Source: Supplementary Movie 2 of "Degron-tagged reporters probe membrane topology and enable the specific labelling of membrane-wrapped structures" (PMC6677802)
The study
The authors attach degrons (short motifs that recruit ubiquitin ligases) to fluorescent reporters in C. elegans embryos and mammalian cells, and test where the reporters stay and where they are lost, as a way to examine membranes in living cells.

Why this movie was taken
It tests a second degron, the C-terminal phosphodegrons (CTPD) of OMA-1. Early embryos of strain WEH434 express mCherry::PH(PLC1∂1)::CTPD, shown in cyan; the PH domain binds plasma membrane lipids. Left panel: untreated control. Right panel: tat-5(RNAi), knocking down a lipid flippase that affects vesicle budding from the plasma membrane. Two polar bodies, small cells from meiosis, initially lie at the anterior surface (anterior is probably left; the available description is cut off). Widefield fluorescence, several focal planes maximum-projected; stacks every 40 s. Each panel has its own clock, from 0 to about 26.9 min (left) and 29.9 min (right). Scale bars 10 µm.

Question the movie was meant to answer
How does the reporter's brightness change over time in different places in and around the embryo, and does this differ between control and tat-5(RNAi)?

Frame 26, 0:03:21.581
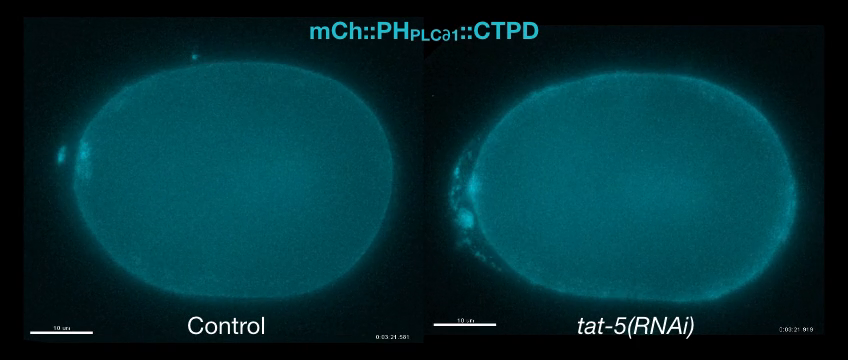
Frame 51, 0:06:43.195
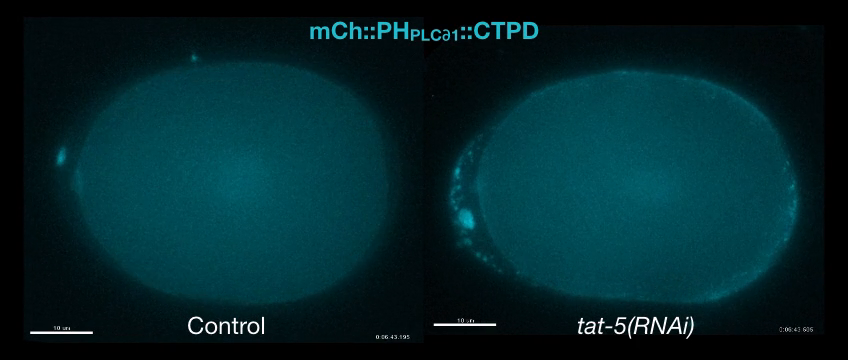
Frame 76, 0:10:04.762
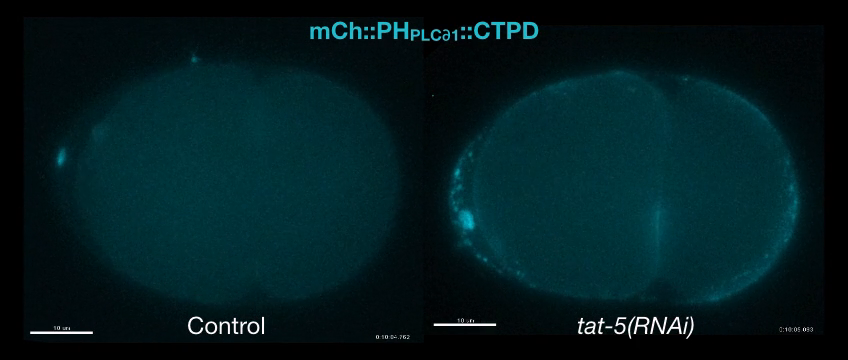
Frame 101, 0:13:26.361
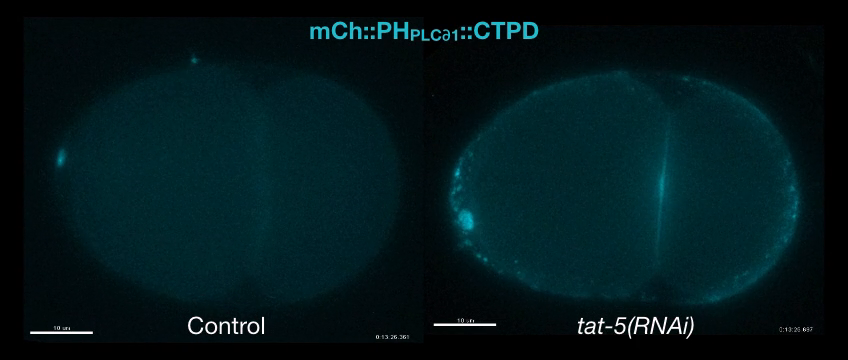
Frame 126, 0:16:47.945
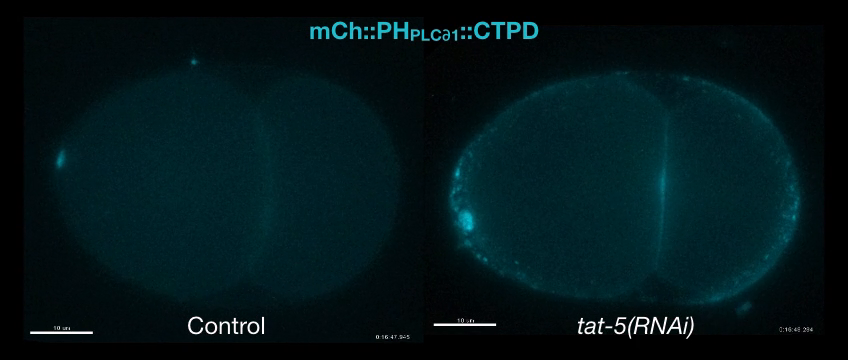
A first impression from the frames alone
The tat-5(RNAi) embryo also has a dim body that glides along the anterior surface during cytokinesis, a probable second polar body. The notes describe this body only in the control. The close-ups suggest a counterpart in tat-5(RNAi). A weak spot remains where the anterior cortical patch fades. It sits at the anterior surface at frames 51-63, then appears as a faint elongated body displaced along the surface by frames 76-81, while the bright neighbouring body stays fixed. The control's dim body moves over the same interval (about frames 69-86), but around the opposite side of the anterior pole. Shared timing with the first cytokinesis suggests that cortical flow or shape change carries both bodies (inference). Other work describes the second polar body as mobile and the first as fixed in the eggshell. If this is correct, each embryo has one fixed bright body and one mobile dim body, so the mutant's bright anterior body is probably its first polar body rather than a mass of vesicles. The signal is faint, so a cortical ruffle or out-of-focus membrane remains possible.

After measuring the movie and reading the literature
Likely second polar body in flippase-depleted worm embryo
In the single TAT-5-depleted worm embryo filmed through its first division, a faint membrane-rich spot at the front appears to shift about 9 micrometres along the surface as the furrow forms; it is probably, but not provably, the second polar body.

The tests that would settle this, chromatin in the dim body, a cortex marker and a second tat-5 embryo, cannot be run here. The movement rests on 1 of 1 tat-5(RNAi) embryo.

When a C. elegans egg finishes meiosis it leaves two polar bodies at its front. The first is held in the eggshell; the second is later eaten by an anterior cell. The first reader proposed that the tat-5(RNAi) embryo, like the control, has a dim mobile body beside a bright fixed one.

The observation is partly confirmed. Each stack is repeated for five movie frames, so the interval is seven time points. In tat-5(RNAi) a compact spot sits at the anterior cell edge at frames 51-61 (z 4.1-7.9). The brightest angle then goes 181, 175, 169, 154 degrees from frame 61 to 76, about 9 um in two minutes, and at frame 76 a distinct patch reads 1.19 of cytoplasm against 0.92 at its mirror position. Several measurements weaken the link. The global z falls to about 1 at frames 76-81. The angle jumps back to 169 at frame 81 and 157 at frame 86. Later frames show peaks of similar height near 166-172 degrees, beside the brightening neighbour. The start place does not darken and the end place stays bright to frame 96. The control body is far clearer (SNR 17-22) and moves about 15 um the other way. Both events coincide with furrow appearance.

The interpretation is partly supported. The second polar body is the best reading (about 55%). In 2 of 2 histone-marked embryos the first polar body stays and the second moves. But the tat-5 spot is the remnant of a large bright membrane patch and becomes a smear, so a fold or patch of cortex (about 30%) or glare with gap closure (about 10%) remains possible. Transport by cortical flow is untested; rotational flow near ring formation is published. Opposite directions in two embryos cannot be assigned to tat-5.

That the bright tat-5 body is a polar body is already marked in Fig. 3b, which skips the minutes of the glide. The Supplementary Information PDF was not opened.

The nearest paper, PMC7385141, found with histone and membrane markers that the second polar body is not engulfed by the 24-cell stage in tat-5(RNAi), n=10. A free second polar body in such embryos is therefore known. What is left is a possible short shift at first cleavage, seen once; no other movie opened covers that stage in tat-5.

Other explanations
1. Patch or fold of zygote cortex or membrane (about 0.3). For: the spot is the remnant of a large bright anterior patch at f1-26, and it becomes elongated. Against: it stays a discrete point at f56-61 while surrounding cortex fades.
2. Glare from the brightening anterior body plus closing of the anterior gap at f66-86 (about 0.1 as the explanation of the apparent movement). For: late peaks at 166-172 deg of similar height and the unchanged signal at the start place. Against: the distinct peak at f76, about 35 px from that body, without a mirror peak.
3. Surface extracellular vesicles (about 0.05). For: tat-5 embryos have many. Against: vesicle puncta here are sharp and fixed, this spot is diffuse.
4. Noise, drift or splicing of frames: unlikely; bright body and eggshell vesicles stay in place, and the spot is in several independent stacks.

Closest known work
Nearest: PMC7385141 (opened): in tat-5(RNAi) embryos the second polar body, marked with PH and histone to avoid confusion with vesicles, is not phagocytosed by the 24-cell stage (n=10), while controls engulf at the two- or four-cell stage. Same: a free second polar body in tat-5(RNAi). Left as new: only its possible short shift at first cytokinesis, in one embryo.
PMC10082395 (opened): same reporter; second polar body internalization defective in tat-5(D244T); no glide in passages read.
PMC6803361 (opened) and PMC4269833 (opened): rotational cortical flow in the one-cell embryo before ring formation, and whole-cell rotation during zygote division (cited from Schonegg 2014, not opened). Right time for the motion; no polar body tracking in passages read, no tat-5.
PMC11581207 (opened): the second polar body beside blastomeres, then engulfed; no tat-5.
PMC6677802 (source, opened): first polar body fixed, second engulfed.

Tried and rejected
Automatic edge path locked onto outer vesicles or frame edges, so its z values were discarded; the polar kymograph of a check was contaminated too. The edge used in checks was hand-read from a check plots and kept fixed although the cell edge moves, a bias in f66 and later. DoG search for a late body in tat-5 found only a vesicle and cell contacts, so late absence rests on the eye; the same search found the control body at SNR 12-16 from f161. Movie 1 tat-5: a bright fixed anterior body and adjacent surface patch, but no resolved second body, 0 of 1, which does not support the reading. Movie 1 control: a dim body becomes a ring inside an anterior cell.

